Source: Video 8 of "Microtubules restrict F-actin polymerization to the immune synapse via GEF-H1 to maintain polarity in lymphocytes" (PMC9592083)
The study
The authors pair mouse B lymphoma cells (IIA1.6) with antigen-coated oil droplets that stand in for antigen-presenting cells, film the contact (immune synapse) in 3D by spinning disk confocal microscopy, and test the roles of actin and microtubules.

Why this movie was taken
It combines a change in RhoA, a small GTPase that regulates actin, with loss of microtubules. Cells express F-tractin-tdTomato, which reports F-actin, shown in inverted grey (darker means more signal). They also express either wild-type RhoA (WT) or dominant negative RhoA (DN, T19N). They were pretreated for 1 h with DMSO (control) or 5 µM nocodazole, which depolymerises microtubules, and the drug was kept in during filming. The blue outline is the droplet, coated with F(ab′)2 anti-mouse IgG. There are four panels without condition labels; from the caption order, probably WT on top, DN below, DMSO left, nocodazole right, but this is not confirmed. The clock, read as min:s, runs from 00:30 to 29:30; images were taken every 30 s. Scale bar 5 µm, from the matching figure.

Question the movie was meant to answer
How do cell shape and F-actin distribution over time compare between RhoA WT and RhoA DN cells, with and without nocodazole?

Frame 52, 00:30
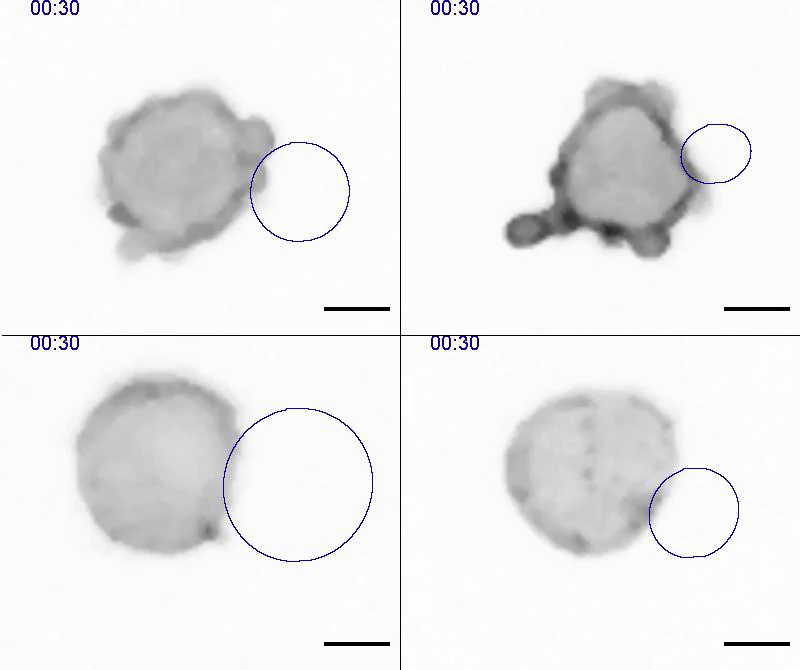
A B cell reads surface antigen through its B cell receptor, and at the contact it normally polymerises actin, spreads, and turns its centrosome and microtubules toward the synapse to extract and take up antigen. Here the droplet's anti-IgG engages that receptor. RhoA-GTP drives formins and, through ROCK, myosin II, so it sets cortical tension. In T cells, nocodazole raises RhoA activity and causes ROCK-dependent blebbing, probably by releasing the RhoA activator GEF-H1 from microtubules [PMC2808253]. T19N RhoA should block this route by tying up such activators, so the movie asks whether the effects of microtubule loss need RhoA.

The opening card names the four conditions, and at 00:00 the fields hold droplets but no cells, so these contacts are probably less than a minute old. The cells start in different states. The WT nocodazole cell looks hypercontractile: its F-actin cortex is thick and uneven, its body angular, and rounded bleb-like protrusions emerge around it, the longest pointing away from the droplet. Because the drug had an hour to act, this shape probably predates antigen contact. The WT control also carries a few blebs, on a thinner cortex. Both DN cells are round and smooth with weak cortical F-actin, as expected if RhoA activity is low, even with nocodazole. The DN nocodazole cell has a faint F-actin patch at its droplet, perhaps an early synaptic response.

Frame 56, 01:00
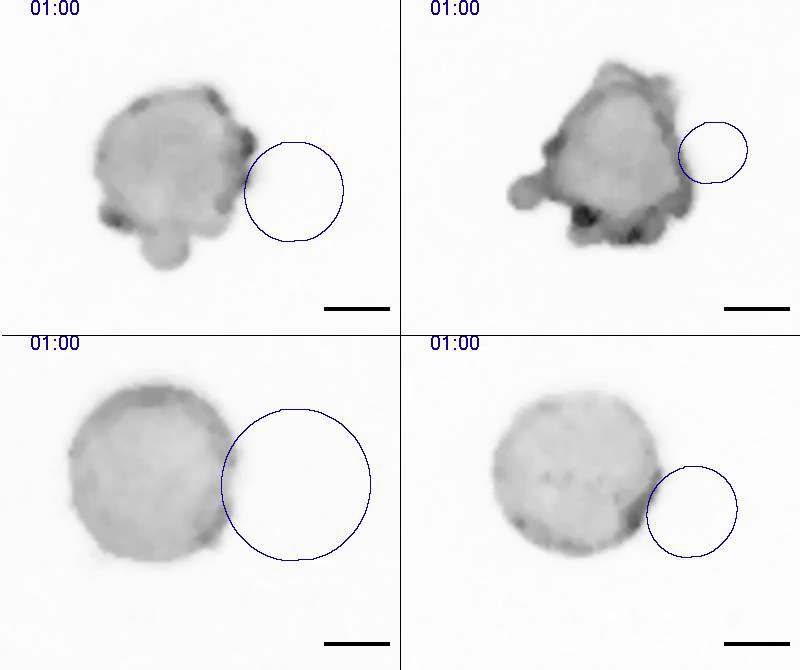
Both WT cells are running bleb cycles, in which contractile pressure inflates membrane that has lost its cortex, then F-actin rebuilds beneath it and the rebuilt cortex is drawn back [PMC4632591], probably by myosin II. In the control, the pale bleb beside the droplet has shrunk into a compact F-actin-rich knob, as expected of retraction, while a larger F-actin-poor bleb bulges from the flank, probably newly inflated.

The WT nocodazole cell remodels more strongly: its long protrusion has been replaced by a shorter, paler one, and F-actin is concentrated in clumps among the blebs away from the droplet. At 30 s sampling, I can't tell whether the protrusion shortened and swung or collapsed as another formed. Its contractile activity isn't focused on the synapse.

The DN cells stay smooth and round. The nocodazole one strengthens its F-actin patch at the droplet to about twice the level typical of its cortex, supporting an early synaptic response. This polymerisation probably needs little RhoA, perhaps using Rac/Cdc42 and Arp2/3.

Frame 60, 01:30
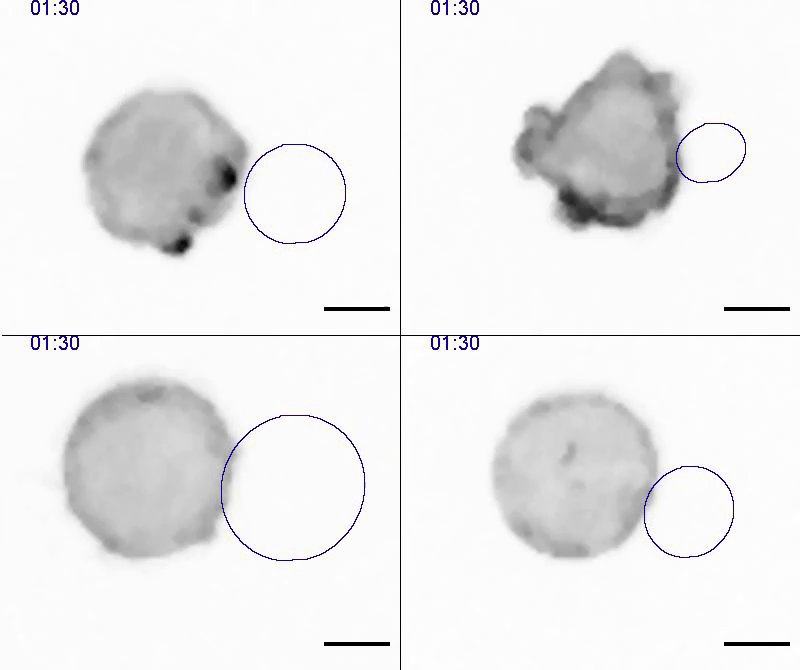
The WT control cell completes a bleb cycle. The F-actin-poor bleb on its flank has collapsed within 30 s into a small, F-actin-dense knob, supporting the reading that it was newly inflated. F-actin probably rebuilt under its membrane, and myosin II pulled it in. Another dense focus lies near the droplet, possibly the remnant of the earlier knob, while the rest of the cell rounds up.

The WT nocodazole cell retracts some blebs and grows others. Its side away from the droplet flattens as the F-actin clumps there merge into a denser mass, but the neighbouring protrusion broadens, gains F-actin and carries a new small bulge. Retraction here doesn't restore a round cell, as if contractility stays high across the cortex.

The DN cells remain round. The nocodazole one has largely lost its F-actin patch at the droplet, so this first synaptic response was brief: the actin there assembled and disassembled within about a minute.

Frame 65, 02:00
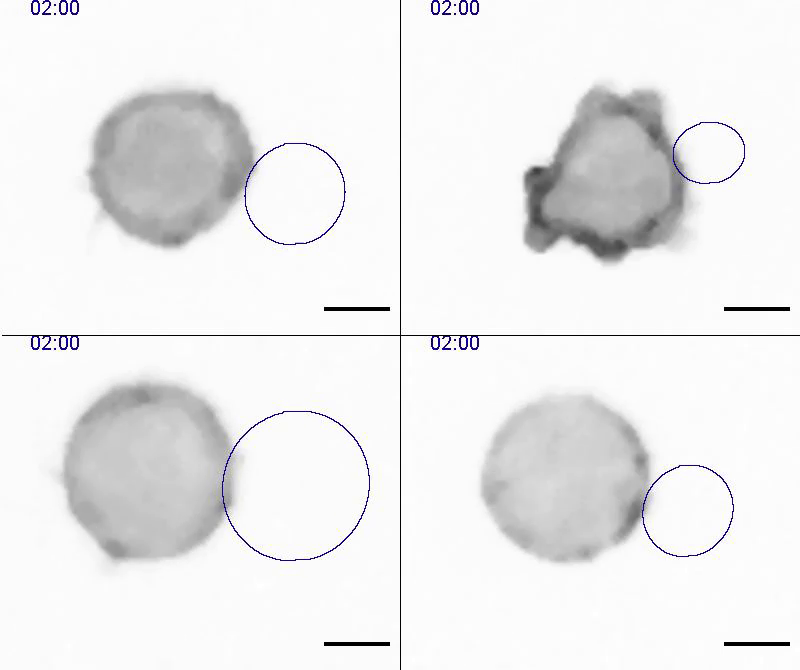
The WT control cell has ended its blebbing for now. Its dense F-actin knobs are gone, and a smooth, fairly even cortex surrounds a rounder cell, so the actin that closed those blebs has probably disassembled or spread into the cortex.

The WT nocodazole cell keeps cycling. The protrusion away from the droplet has flattened against the body into a dense F-actin band with small bulges at both ends, as expected of a bleb rebuilding its cortex and being pulled in. Elsewhere new blebs emerge: the single peak has become two pale lobes, and another pale bulge swells beneath the droplet contact. Darker F-actin lies inside these bulges, probably the old cortex from which membrane detached.

The DN nocodazole cell stays round, but its F-actin patch at the droplet is back at about its 01:00 strength. The response may be pulsing, or moving through the imaged plane. The DN control is nearly unchanged.

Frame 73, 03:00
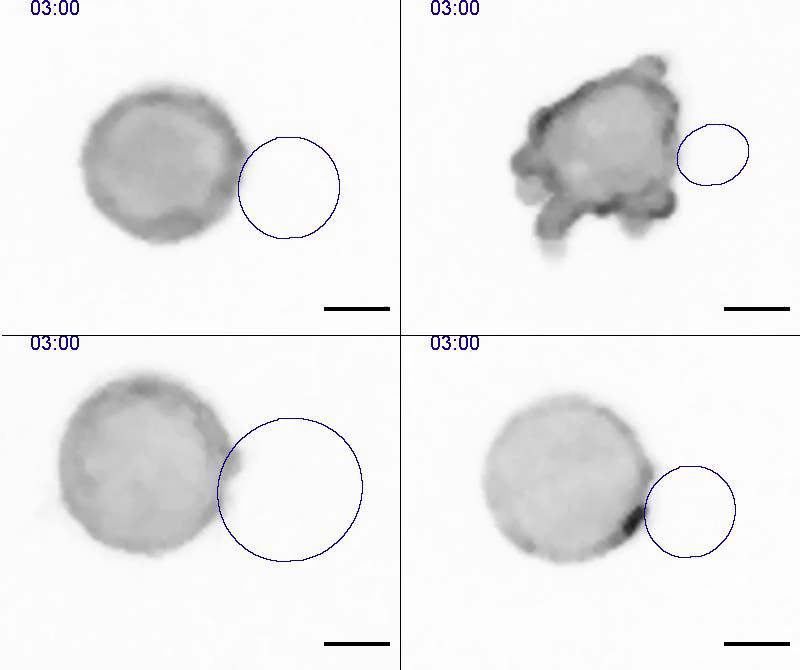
The DN nocodazole cell now focuses its actin response on the antigen. Its synaptic patch first pushed out as a small, ruffled F-actin-rich protrusion against the droplet, then compacted within 30 s into a dense plaque, about three times the level typical of its cortex and the strongest F-actin signal in this cell. The rest of the cortex stays smooth and weak. The patch has now persisted through several frames and changed form in place, which favours repeated local polymerisation over drift through the imaged plane. Receptor signalling can probably still drive this without microtubules and with low RhoA activity.

The WT nocodazole cell instead spreads its actin activity around its periphery. A finger-like protrusion with a clear F-actin wall now carries an F-actin-poor cap, probably a new bleb inflating where the rebuilt cortex failed. Other pale blebs swell nearby, while the droplet-facing side flattens without F-actin enrichment.

The WT control stays round and bleb-free. The DN control gains only a small F-actin bump beside its droplet.

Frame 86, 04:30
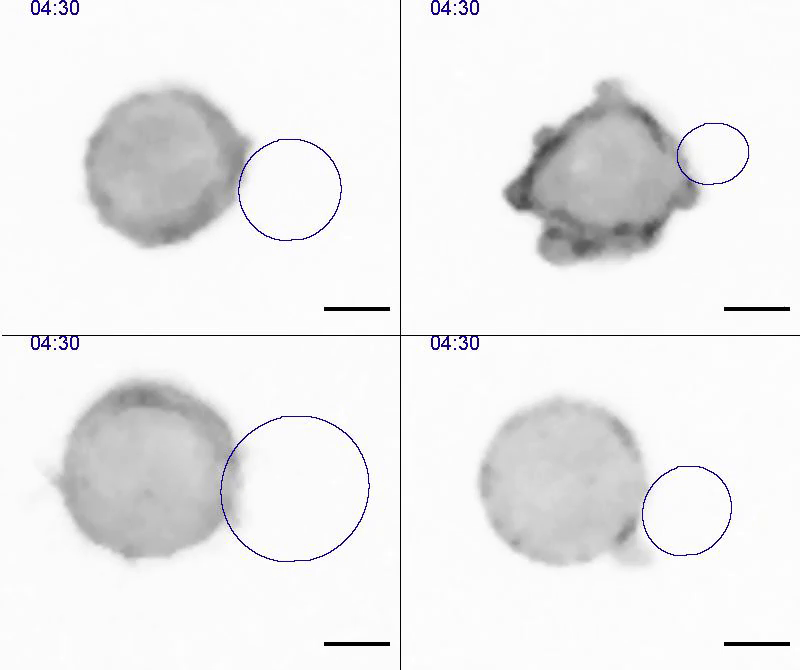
The two DN cells now diverge at the antigen contact. The DN nocodazole cell dismantled most of its dense plaque within 30 s, and only a weaker, fluctuating band remained, so this actin response turns over rather than building a stable structure. Its F-actin strip now lies at the base of a faint bulge beside the droplet. This could be a bleb detaching from old cortex, implying some residual contractility, or a thin lamella. The DN control extends a faint F-actin-containing rim along the droplet surface, and its overlap with the droplet has grown from about 4 to more than 6 µm² since 00:30. This probably reflects early spreading, although overlap in depth could contribute. On its opposite cortex a small F-actin focus flares at 04:00 and leaves a fine process by 04:30, so its actin assembly isn't confined to the contact.

The WT nocodazole cell keeps blebbing around its periphery. A bulge forms at the droplet's edge and persists for a minute, while dense F-actin clumps in the protrusions farther from the droplet give way to a broader band with a fresh pale bleb. Contact therefore doesn't stop peripheral remodelling.

The WT control stays nearly round, with a slight F-actin-rich point beside its droplet.

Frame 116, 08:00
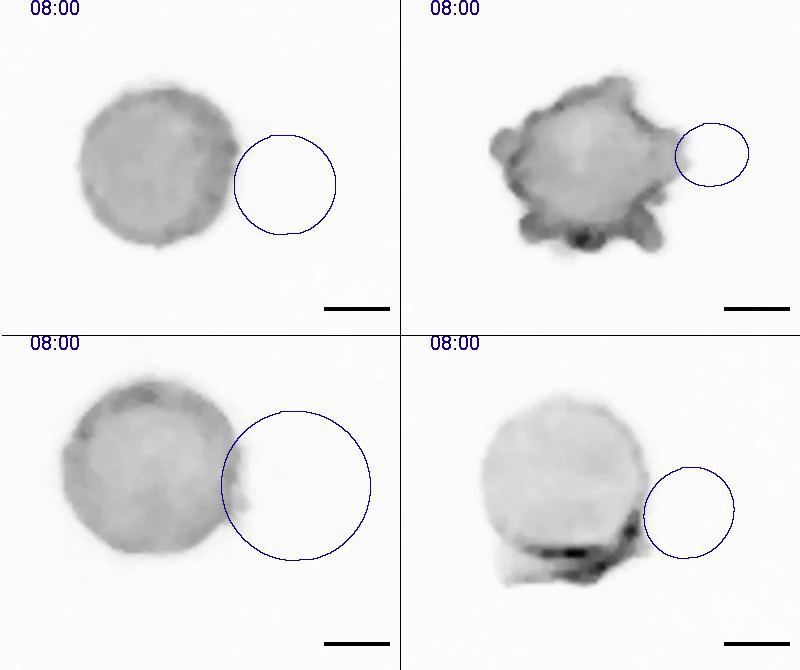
The DN nocodazole cell builds actin in repeated pulses at the antigen contact. A dense focus at 05:00 is nearly gone by 05:30, a new band forms along the droplet by 06:30 and compacts at one edge by 07:00. A sheet emerges there at 07:30, and by 08:00 it is far larger and angular, sweeping with dense F-actin bands from the contact around the cell's flank. This looks like a ruffling lamella, probably driven by Rac and Arp2/3, and makes the lamella reading of the earlier faint bulge more likely than a bleb. The response has now spread beyond the synapse.

The WT nocodazole cell shows a full bleb cycle beside its droplet: a pale bulge at 05:30 fills with F-actin by 06:00, then shrinks to a nub by 08:00. An F-actin-poor protrusion meanwhile presses against the droplet, while the densest F-actin stays away from it.

The WT control begins to polarise: from about 06:00 its pale area, probably the nucleus, lies away from the droplet and the denser cytoplasm gathers on the synaptic side. It builds no dense F-actin there, and has one brief cortical focus on the opposite side at 05:00. The DN control keeps its rim while its overlap with the droplet widens to about 10 µm².

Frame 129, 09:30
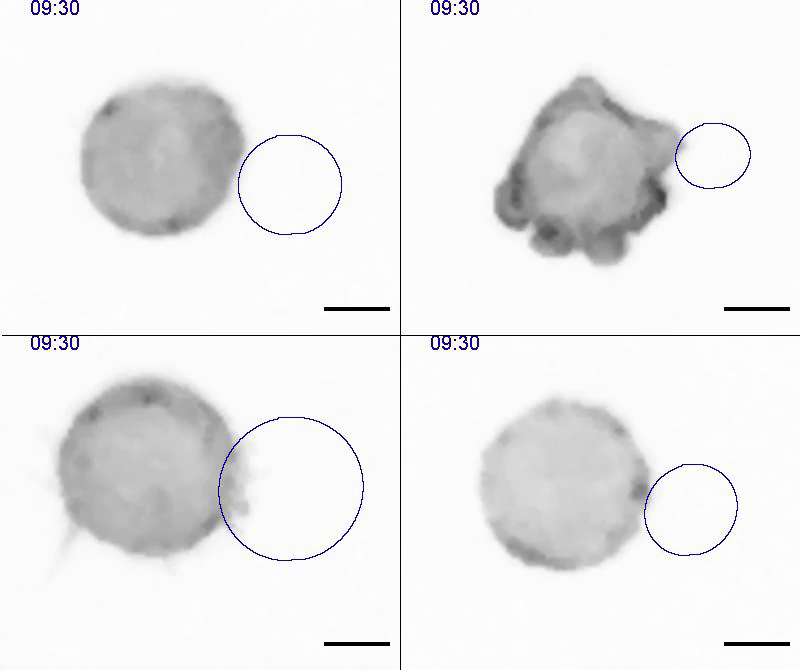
The DN nocodazole cell withdraws its ruffling lamella as fast as it built it. Within 30 s the sheet collapses into a dense F-actin band on the flank, leaving a small spike beside the droplet. By 09:00 F-actin lines the droplet-facing cortex, and by 09:30 only a contact focus and a weak flank band remain. The cell is round again, so its bursts are large but brief, probably Rac-driven assembly followed by rapid disassembly.

The WT nocodazole cell shows how its blebs close. Near the droplet, a bleb acquires an F-actin shell by 08:30, the shell thickens by 09:00, then it collapses into a dense cap, probably as myosin II contracts the rebuilt cortex. Far-side blebs also cycle, while the F-actin-poor protrusion stays on the droplet.

The DN control again extends thin processes away from the droplet, either filopodia or retraction fibres, while its synaptic rim persists and its overlap with the droplet reaches about 11 µm². The WT control deforms slightly and shows shifting cortical foci, without blebbing, and its cytoplasm remains denser on the synaptic side.

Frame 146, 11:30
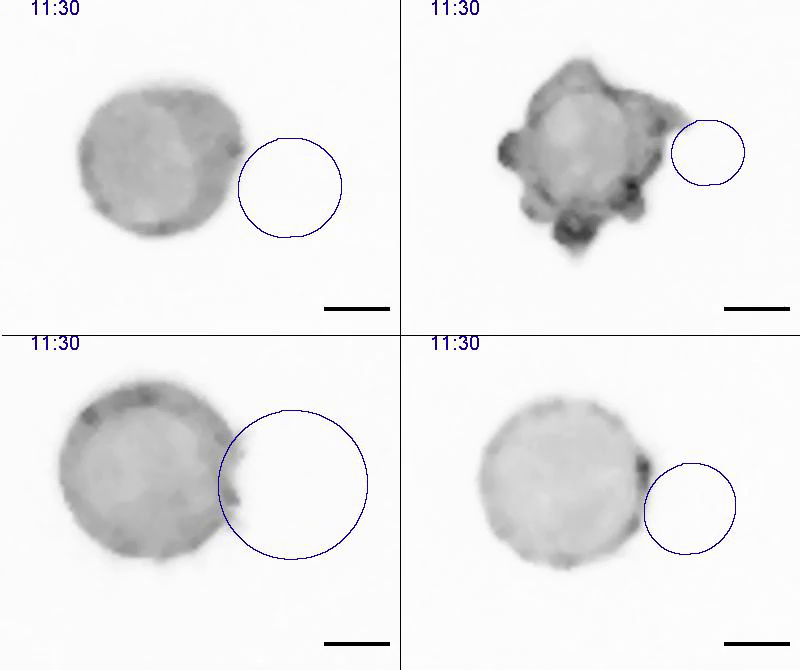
The WT nocodazole cell keeps redirecting contraction around its cortex. Its neighbouring blebs on the far side merge and flatten by 10:30 into one dense F-actin band, suggesting that rebuilt cortex pulled them in together. The band soon fails as an envelope: pale membrane bulges beyond it, then by 11:30 F-actin-rich blebs and a fresh pale tip replace it. A flank bleb appears by 11:00 and fills with F-actin within 30 s. The protrusion at the droplet also gains F-actin and narrows, so at this stage it is being reinforced or retracted rather than spreading.

The DN nocodazole cell stays round while an F-actin arc builds on its droplet-facing cortex by 10:30, fades, then leaves a compact contact focus. This pulse, unlike the lamella, remains local.

The DN control loses its thin processes but keeps a patchy synaptic rim. The WT control holds its polarised layout, with the pale, probably nuclear area away from the droplet and more cytoplasm on the synaptic side, still without a dense F-actin patch at the contact.

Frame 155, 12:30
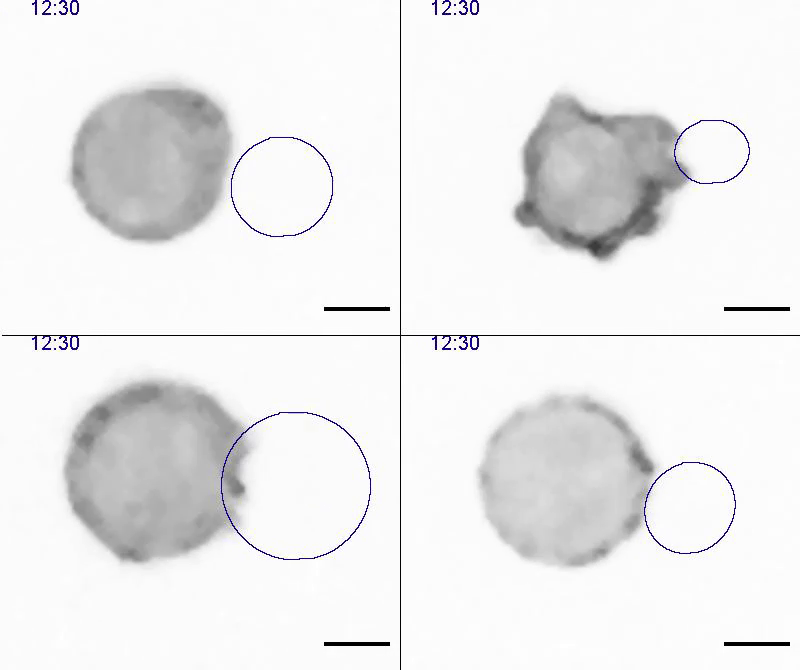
The WT nocodazole cell contracts its far-side cortex while a broad, F-actin-poor lobe expands onto the droplet. Far from the droplet, the dense F-actin blebs compact by 12:00, then flatten into a thick cortical band with small knobs. A pale flank bulge fills with F-actin by 12:30, repeating the cycle of inflation and cortex rebuilding. At the contact, a second pale bulge appears beside the narrow protrusion at 12:00, and by 12:30 the two form one lobe that touches more of the droplet, so the earlier narrowing there has reversed. The lobe's weak F-actin suggests pressure-driven blebbing, perhaps helped by far-side contraction, rather than a lamella built by actin polymerisation.

The DN nocodazole cell loses its contact focus by 12:00, then rebuilds an F-actin arc near the droplet by 12:30, another local pulse. The DN control's synaptic focus persists and strengthens. The WT control stays round without blebs, its cytoplasm still denser on the synaptic side.

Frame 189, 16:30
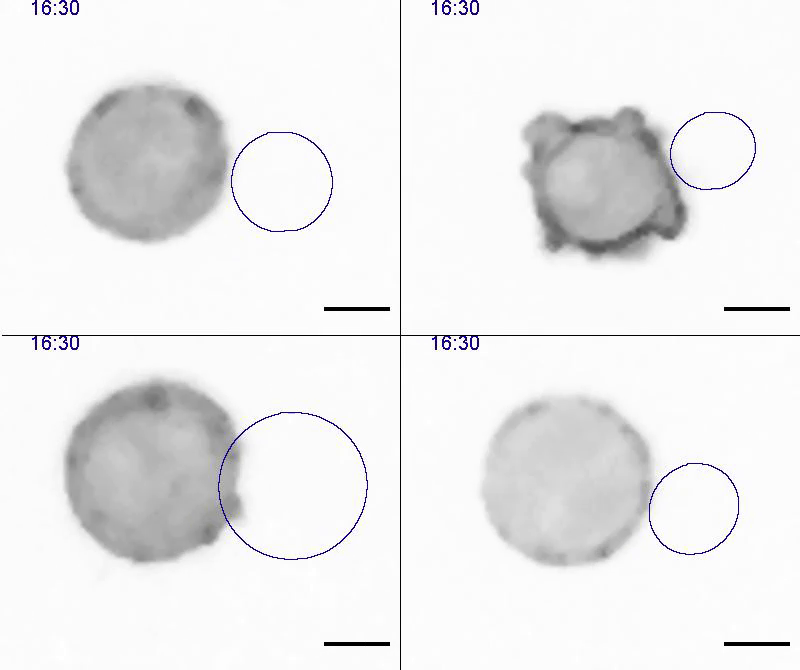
The WT nocodazole cell pulls its droplet lobe back in, so this spreading was temporary. F-actin appears at the lobe's tip at 13:00, when its overlap with the droplet peaks near 3 µm², and by 14:30 the lobe has been absorbed into a rounder body with only small blebs at the contact. A dense F-actin band then builds on the droplet-facing cortex by 15:30 and flattens into a straight wall by 16:30. This is probably bleb closure on a larger scale, with rebuilt cortex contracting, although receptor signalling may contribute to the band. Fresh pale blebs at the cell's corners show that contractility remains high.

The DN nocodazole cell keeps pulsing: its arc spreads along the droplet-facing flank, a spiky protrusion appears at 13:30, a contact focus flares at 15:00 and is gone by 15:30, and a band along the droplet side flares again at 16:00. By 16:30 its cortex is weak and quiet.

The DN control's synaptic focus didn't keep strengthening; its rim has dwindled to a small knob, while an F-actin patch persists elsewhere on the cortex. Its whole-cell reporter signal is now more than a third above the start, mostly in the interior, so later darkening there need not mean more cortical F-actin. The WT control stays round.

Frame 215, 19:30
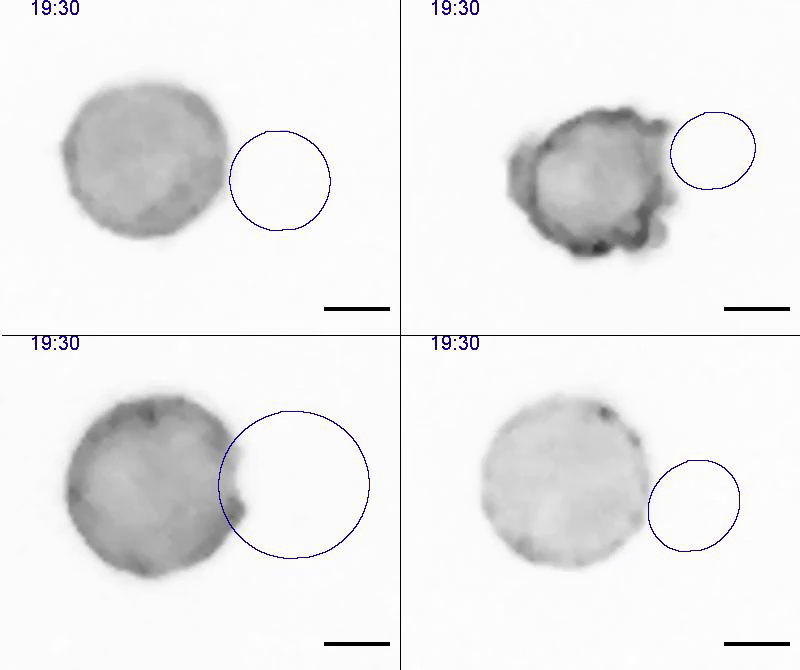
The WT nocodazole cell takes its droplet-facing F-actin wall apart within about 90 s, so this was another passing contraction of rebuilt cortex, not a stable synaptic structure. By 17:30 the wall has become a dense point at the droplet, while F-actin also concentrates at a far corner and along the adjoining cortex. The droplet-facing side then turns pale, and from 18:30 to 19:30 it no longer overlaps the droplet in this plane. Near the droplet, a pale bleb from 18:00 gains an F-actin shell, compacts by 19:00, and a new pale bleb appears beyond it. A far-side bleb instead lasts the whole interval, flattening into a cap outside the denser cortex, so closure speed varies locally, perhaps with myosin II recruitment.

The DN nocodazole cell ends its quiet spell with a dense focus at 19:00, already fading by 19:30. This pulse lies on the flank away from the contact, so its actin bursts need not be triggered locally by antigen.

The DN control keeps its synaptic knob and flares a dense focus just beside the contact at 17:30, so it can still assemble F-actin near antigen. The WT control stays essentially round and bleb-free.

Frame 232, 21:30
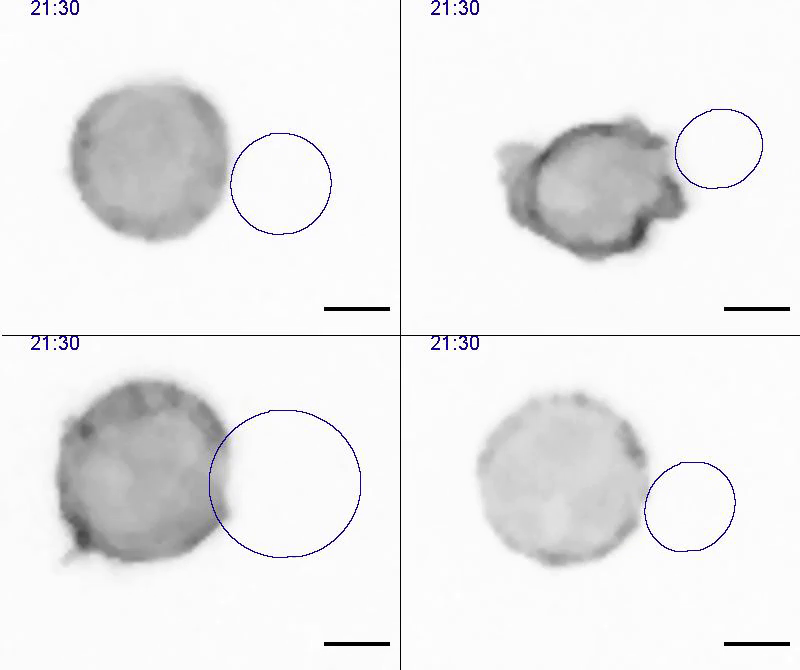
The WT nocodazole cell draws in most of its blebs, then inflates a new set, so its blebs sometimes rise and fall together. The pale bleb near the droplet collapses into a dense F-actin focus by 20:00. The far-side cap shrinks by 20:30, leaving the cell at its most compact, with a profile of about 109 µm². Within 30 s pale bulges appear on both the far side and near the droplet, as if contraction raised internal pressure until weak cortex gave way. By 21:30 the far-side lobe has lengthened, while the bulge beside the droplet has gained F-actin.

The DN control gradually loses its synaptic knob and instead gathers F-actin on the opposite cortex, where a dense focus at the base of a thin process suggests a filopodium or retraction fibre. Its actin response to antigen is therefore not stably maintained.

The DN nocodazole cell loses its 19:00 focus, then builds a modest patch on the droplet-facing flank by 21:30, another pulse. The WT control stays round, but its cytoplasm is no longer denser on the synaptic side, so the polarised layout has faded.

